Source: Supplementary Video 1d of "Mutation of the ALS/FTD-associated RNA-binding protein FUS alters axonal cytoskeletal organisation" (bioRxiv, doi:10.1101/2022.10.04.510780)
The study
The authors express normal or altered forms of the RNA-binding protein FUS, which is linked to the neurodegenerative diseases ALS and FTD, in Xenopus laevis embryos, and examine the cytoskeleton, mechanical properties and branching of retinal ganglion cell axons.

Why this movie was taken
It belongs to a set of live recordings showing each FUS form in axons. Messenger RNA was injected at the four-cell stage; eye primordia were dissected at stage 33-34 and cultured on laminin, and axons grew out overnight. This movie shows FUS(16R), which carries sixteen added arginines to mimic the under-methylated FUS of FTD, fused to GFP. Single panel, greyscale; brightness is the GFP signal, so it reports where the FUS protein is. There is no separate membrane or cytoskeleton marker. The legend states one frame per second for one minute, played at 5x, but this file has 30 frames, so the exact timing is unsure. No clock is printed. White scale bar (bottom right) 5 µm.

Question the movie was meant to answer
How is FUS(16R) distributed in a living axon, and does that distribution change over the recording?

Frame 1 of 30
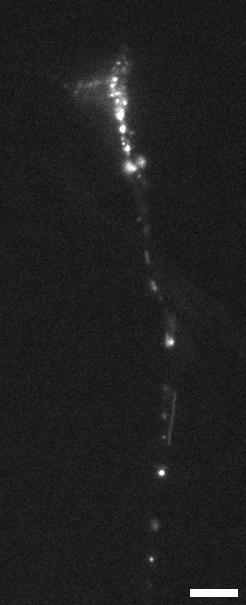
A retinal ganglion cell extends its axon over laminin, steering with a growth cone that, in the eye, would lead it toward the brain. Such axons rely on RNA granules carried along microtubules to supply mRNAs for local translation, and FUS is one of the proteins in these granules. From other work, FUS condenses through contacts between its arginines and tyrosines. Arginine methylation weakens those contacts, so sixteen extra arginines should favour denser, less dynamic assemblies. The recording asks where FUS(16R)-GFP sits in the axon and whether those assemblies move, fuse or exchange material.

At the start, FUS(16R) is already strongly clustered rather than spread evenly through the axoplasm. Granules crowd the last 12 µm or so of the axon, probably the growth cone and its neck, where a faint side process suggests a filopodium or lamella. Two larger bodies, over 1 µm across, sit at the base of this zone. Along the shaft behind it, granules are sparse and separated by stretches with little diffuse signal, as expected if most axonal FUS is held in assemblies. A thin, straight 5 µm streak beside the shaft could be a FUS-decorated tubule or fibre; without a second marker its identity is open. One frame cannot separate transported granules from stalled ones.

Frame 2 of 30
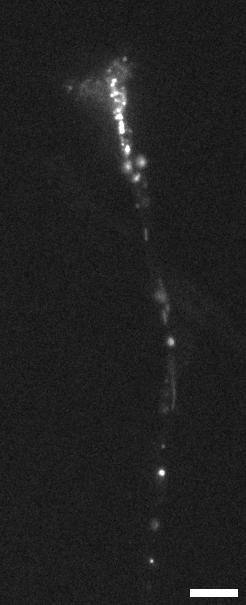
The axon is carrying part of its FUS(16R) quickly along the shaft while other assemblies stay parked. The 5 µm streak keeps its length but lies about 3.5 µm closer to the growth cone. That is roughly 1.7-3.5 µm/s, depending on the frame interval, so directed motor transport on microtubules fits better than diffusion. This weakens my earlier idea of a fixed fibre: it is probably a tubular cargo carrying FUS, perhaps an organelle. A short rod nearer the tip may also have advanced. Several compact granules in the shaft stay put, so they are probably tethered or stalled.

At the base of the growth cone, the larger bodies persist, but a compact granule now sits about 1 µm rearward, next to them. It probably came from the brighter body, which dims, making that body an overlap of two assemblies rather than one; true fission is less certain. Granules in the neck rearrange without clear fusion.

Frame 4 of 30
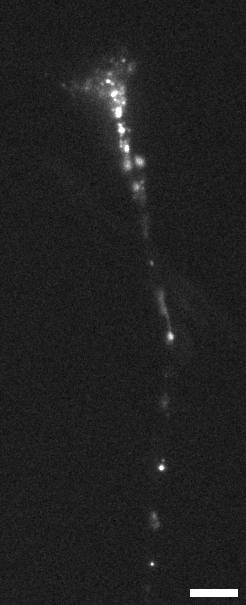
The axon is running traffic in both directions at different speeds, while most of its FUS(16R) load stays parked. Thin streaks and a small dot reappear 2-5 µm nearer the growth cone from frame to frame, although linking one streak to the next is uncertain. The long streak seems to pass the bright mid-shaft granule, which barely moves, so that granule is probably held in place without blocking the track.

The compact granule near the growth cone base backs away another 1 µm and loosens into a small cluster. That steady, slower rearward movement suggests dynein-driven transport, though cytoskeletal drag is possible, and it supports the overlap reading over fission. Farther back, a tiny granule probably also moved rearward to stop beside a bright one, and the two remain distinct: contact, but no fusion yet.

The growth cone's side lobe now looks more granular than hazy, probably because small FUS granules spread into the lamella, though focus could contribute. The large neck granules keep their beaded order.

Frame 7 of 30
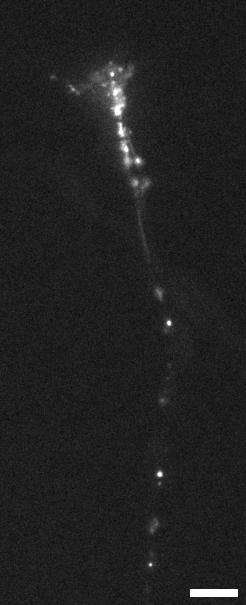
The axon is sending its tubular FUS(16R) cargo forward past assemblies that stay behind. The 5 µm streak slides off a fuzzy body in the shaft, and its front covers about 2, 3, then 4 µm in successive frames, so it probably sped up after clearing an obstacle or engaging more motors, probably kinesins. A small dot ahead of it travels at a similar speed and disappears near the granule cluster behind the growth cone; whether it joins that cluster is unclear.

The bright mid-shaft granule creeps 1.4 µm forward and leaves faint signal behind, so my "parked" label was too strong: it is loosely held or slowly pulled. The cluster behind the growth cone stops retreating and shifts slightly forward, which weakens the steady dynein reading. Farther back, the tiny granule appears to pass its bright neighbour and emerge on the cell-body side, arguing against rapid, irreversible fusion there.

In the growth cone, granules now line a narrower side process, its outermost one farther out, probably as the lamella remodels. The neck stays packed.

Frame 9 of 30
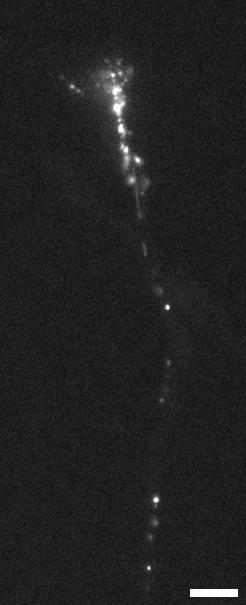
The axon is now moving even its bright, compact FUS(16R) granules along the shaft, in opposite directions. The proximal granule runs toward the cell body, about 1.4 then 1.2 µm per frame, probably driven by dynein. The tiny granule travels just ahead of it, their gap narrowing from about 1 to 0.7 µm without fusion, so they may share a track or a linkage. The mid-shaft granule advances 0.8-0.9 µm per frame, so "loosely held" no longer fits: it is being steadily transported.

Near the proximal pair, a fuzzy body becomes a loop with a tail, then two separate spots 1.5 µm apart. That suggests a tubular or vesicular carrier pulled apart by motors, though two overlapping cargoes separating is possible.

The long tubular cargo enters the growth cone base at about 2 µm per frame, slipping between bodies that stay behind. A shorter streak follows at similar speed, possibly released from the dimming mid-shaft fuzzy body.

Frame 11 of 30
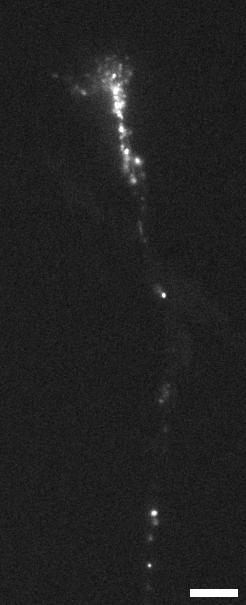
The axon slows its two bright FUS(16R) granules as each nears a fuzzy, nearly stationary body. The mid-shaft granule advances about 0.7, then 0.5 µm; the proximal one moves rearward about 0.9, then 0.5 µm, leaving each roughly 1 µm from the body ahead. Crowding or a tether could be loading the motors, although independent pauses are possible. The tiny granule ahead of the proximal one is no longer resolved: it may have fused, outrun its partner or dimmed. Beyond it, the two separated spots remain apart, but slow movement gives little further support for a carrier being pulled apart.

The long tubular cargo disappears into the packed neck, so the growth cone has probably received it. The shorter streak covers about 1.5 µm, then slows and appears to stretch, as a flexible tubule might if its rear lagged.

In the side process, a pair of granules shifts together about 0.5 µm toward the growth cone centre and then nearly stops, while the outer one dims and the inner one brightens, probably by focus. So small a shared step fits actin retrograde flow or movement of the process itself, and does not require dynein.

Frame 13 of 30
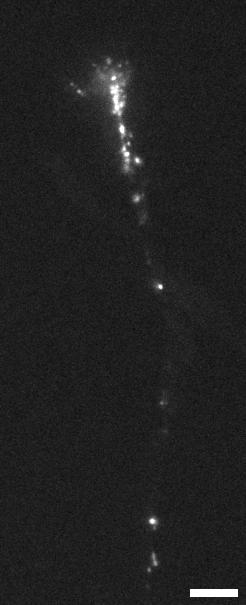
The growth cone appears to be sending some FUS(16R) back toward the cell body. The round body at its base moves about 1.2, then 0.6 µm rearward, opening a gap behind the packed neck. Renewed dynein transport fits best, so its earlier stop was probably a pause.

The short streak's apparent stretching now looks more like separation: its front creeps forward and becomes hazy, while a faint speck behind it moves rearward about 0.8 µm and then becomes too dim to follow with certainty. Opposing motors could have split a tubule, or two overlapping cargoes could have parted.

The proximal bright granule moves 0.7 µm onto the fuzzy body ahead, then nearly stops, with a small shoulder still visible beside it. This supports obstruction or tethering, not complete fusion. By contrast, the mid-shaft granule slows to 0.3 µm, then speeds up to 0.7 µm with its fuzzy neighbour still close ahead, so contact need not stop transport.

In the most proximal shaft, a fuzzy body enters from the cell-body side, and one frame later a rod about 1.5 µm long lies 3 µm farther forward. It could be a tubular cargo, or two cargoes overlapping end to end. In the side process, the granules hold or creep slightly inward, so slow retrograde flow remains possible.

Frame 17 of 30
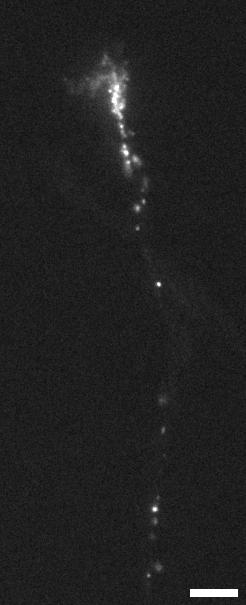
The axon lets a FUS(16R) assembly leave the body that stalled it. The proximal bright granule reverses and creeps about 1.3 µm toward the growth cone, slowing from 0.6 to 0.1 µm per frame, while its dim shoulder stays behind as a separate spot. The two had touched without irreversible fusion. A shift in the balance between kinesin and dynein is a likely cause, though release of a stretched tether could also produce such a decaying move.

Ahead of it, a faint dot runs rearward at about 1.7 µm per frame as a brighter, elongated cargo runs forward at about 3 µm per frame; they cross without obvious merging, as on separate tracks. Traced back at that speed, the forward cargo fits the front part of the earlier rod, whose rear part remains as a fuzzy body, so the rod was probably two cargoes. The mid-shaft granule has stopped, and its fuzzy neighbour is gone: a compact dot appears just ahead and runs about 6 µm toward the growth cone, probably the departing neighbour or part of it.

Near the growth cone, the hazy carrier advances about 3.5 µm past the round body, whose retreat fades out, and a smaller dot sets off rearward from the base. The neck keeps its beads but dims by about a fifth; FUS leaving, bleaching and focus all remain possible. Haze replaces discrete granules in the side process, either lamellar spreading or a focus change; dissolution of the granules is not shown.

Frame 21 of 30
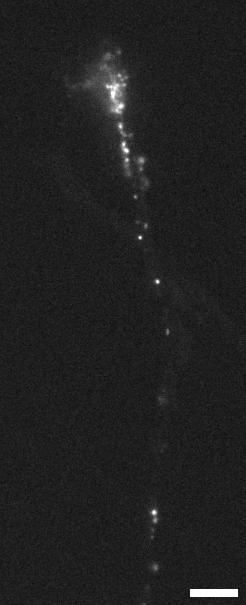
The axon keeps exchanging FUS(16R) cargo past crowded sites, and brief contacts again end in separation. Just behind the growth cone, the round body and the dot arriving from the mid-shaft meet in one spot about as bright as both together, then part. The simplest reading is passing: the dot goes on forward, slowing to a stop, while the body accelerates rearward to about 1.2 µm per frame before slowing. A bounce or exchange of material is possible. The smaller dot from the base travels rearward too, overtaking the body and then falling about 1.4 µm behind it. The renewed retreat means the body's earlier stop was a pause, not the end of transport.

The elongated shaft cargo slows, then accelerates again to about 3 µm per frame, probably kinesin-driven, passing a fuzzy body without capture, while the mid-shaft granule barely creeps. The proximal granule backs onto its shoulder, then separates again, so its release was not lasting and a short tether is plausible. A small dot leaves its fuzzy neighbour toward the cell body.

In the growth cone, the packed load draws its rear edge back by about 0.6 µm, reopening the gap to the beaded neck. The beads stay, so the two pools may be anchored separately.

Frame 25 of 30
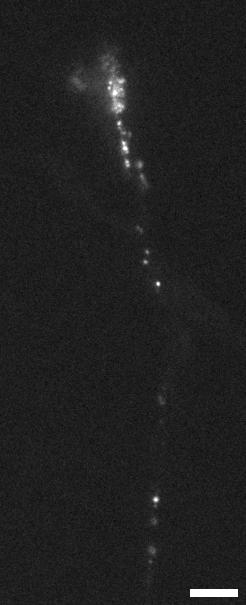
The axon sends a forward FUS(16R) cargo past a stalled granule and two oncoming cargoes without clear capture. The elongated cargo slows to about 2 µm per frame as it crosses the mid-shaft granule, which hardly moves. It then regains nearly 3 µm per frame, lies against the rearward-moving round body for one frame, and by frame 25 is most likely the faint spot about 5.5 µm beyond the granule. The round body from the growth cone base pauses, runs rearward at about 1.5 µm per frame, and stops roughly 2 µm from the mid-shaft granule. The dot about 1 µm behind it, on the growth cone side, fits the smaller rearward dot that had been trailing it. These identities rest on steady speeds; a halt of the forward cargo beside the body is less likely but not excluded.

Farther back, the bright proximal granule advances about 1.3 µm in uneven steps, leaving its shoulder over 2 µm behind. That weakens the short-tether idea and favours a renewed bout of motor pulling. The fuzzy body behind also moves forward, about 1.7 µm in all, as a tiny dot passes it rearward, so even these bodies can be transported.

The neck keeps its beads, while the growth cone's lateral haze gathers into a patch set apart from the packed core. The lamella is probably remodelling, although focus may contribute; granule dissolution remains unproven.

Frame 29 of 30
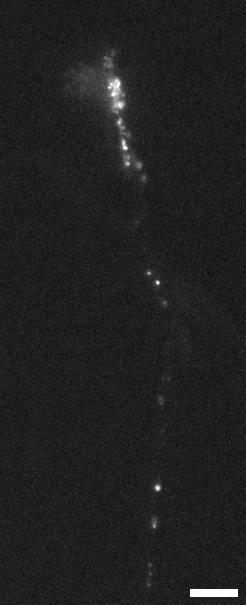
The axon drives another FUS(16R) cargo past its stalled mid-shaft granule without capture. The small rearward dot draws level with the halted round body, then continues at roughly 1.5 µm per frame, overlaps the granule, emerges toward the cell body and slows, while the granule hardly moves and keeps its brightness. This steady run supports passing and needs no reversal or exchange. In frame 26, a faint spot about 3 µm nearer the growth cone base fits the forward cargo continuing on before it is lost there, so the two directions probably crossed on separate tracks.

Farther back, the fuzzy body is carried forward at about 0.9 µm per frame, becoming more compact as it goes, and stops against the shoulder. Their two lobes remain distinguishable, so this is docking rather than shown fusion. The bright granule ahead keeps creeping forward, about 1.2 µm in all. Tiny dots appear behind, probably fresh cargo.

In the growth cone, the lateral patch spreads back into a fan of haze joined to the packed core, consistent with a reversible lamellar change or focus. The core and beaded neck persist, so most FUS stays clustered.

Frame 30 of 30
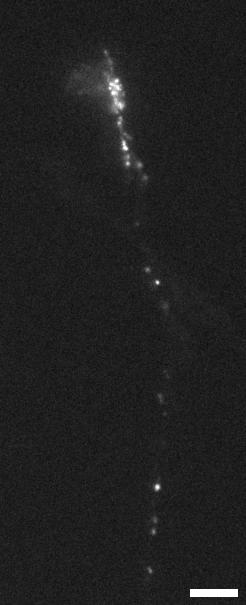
The axon lets its newly docked FUS(16R) pair come apart again. The two lobes that touched in the proximal shaft are now separate spots about 1.2 µm apart, most simply because the rear one backed away by roughly 0.7 µm. A dot arriving from the small group behind could also explain it, since only one elongated spot remains where there were three. The bright proximal granule has nearly stopped and the mid-shaft granule holds still, while its neighbour creeps 0.4 µm forward.

In the growth cone, the granules at the tip give way to a thin, straight process, probably a filopodium or a stretched tubule. The packed core still contains separate granules, and the neck keeps its beads.

Over the recording, FUS(16R) stays clustered as individual assemblies start, stop and reverse. Contacts are mostly brief, with no clear fusion. This fits cohesive assemblies, or FUS on membrane-bound carriers, but neither composition nor material state can be read from GFP alone.

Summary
The retinal ganglion cell axon holds most of its FUS(16R) in discrete assemblies, packed into the growth cone and its neck and sparse along the shaft. Directed movements in both directions, some at 1-4 µm per frame, point to microtubule motors, probably kinesin and dynein. The frame interval is 1 or 2 s, so speeds and times are uncertain.

In frames 1-9, a 5 µm tubular cargo runs forward to the growth cone base, and by frame 11 it is lost in the packed neck. The mid-shaft granule advances about 6 µm by frame 13, then stays nearly still while other cargoes pass. The proximal granule runs about 5 µm toward the cell body by frame 13, then recovers about 3.5 µm by frame 30. A round body leaves the growth cone base rearward in frames 11-24. A smaller dot follows from frame 17 and passes both the halted body and the mid-shaft granule by frame 29; a forward cargo probably crosses them in frames 23-26. Lateral granules give way to haze from about frame 17. The core and beaded neck persist, but neck signal falls by roughly 40% after frame 13, against about 10% in the core.

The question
The movie answers the distribution part clearly for this axon. FUS(16R) is granular, densest in the growth cone and neck, with little diffuse shaft signal; frames 1, 13 and 30 all show this. In three companion recordings of the set, the shaft is filled much more evenly: typical shaft signal is about 0.3-0.7 of its brightest stretches, against under 0.1 here.

It answers the change part partly. The overall pattern lasts, but positions change continually: frames 1-9 show tubular transport, 7-13 opposite granule runs, and 13-30 reversal, stalling and passing. No clear fusion or dissolution occurs, and the lateral haze may be lamellar spreading or focus. The neck's dimming may be FUS leaving, bleaching or focus; the brightest granules are clipped, so these cannot be separated.

The contrast with the companions agrees with other work, where extra arginines promote FUS granules and gelation (PMC5927716), but one axon per recording cannot prove the cause. GFP position alone does not reveal whether assemblies are liquid or gel-like.

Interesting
1. FUS(16R) may ride on a tubular organelle (frames 1-9). The streak is usually longer than its step per frame, so motion blur alone is unlikely. In other recordings of these axons, RNA granules associate with late endosomes (PMC6333918). Confidence is moderate for a tubule, low for its identity. Two-colour imaging with lysosome, mitochondrial or ER markers, at short exposure, would test it.

2. Assemblies meet and separate: the proximal granule and its shoulder (frames 13-25), the round body and oncoming dots (17-26), and the docked pair (29-30). They could be gel-like, membrane-bound, or merely on neighbouring tracks. Confidence is high for separation, low for cause. Faster super-resolution imaging with a membrane marker, and photobleaching recovery compared with normal FUS, would help.

3. The neck keeps a beaded pattern while shaft cargo moves past stalled granules (frames 13-30), suggesting local anchoring. Confidence is moderate for the pattern, low for anchoring, since individual beads may exchange and the pool dims. Photoconverting neck FUS would measure turnover; mild actin or microtubule disruption, with both labelled, could identify the anchor.

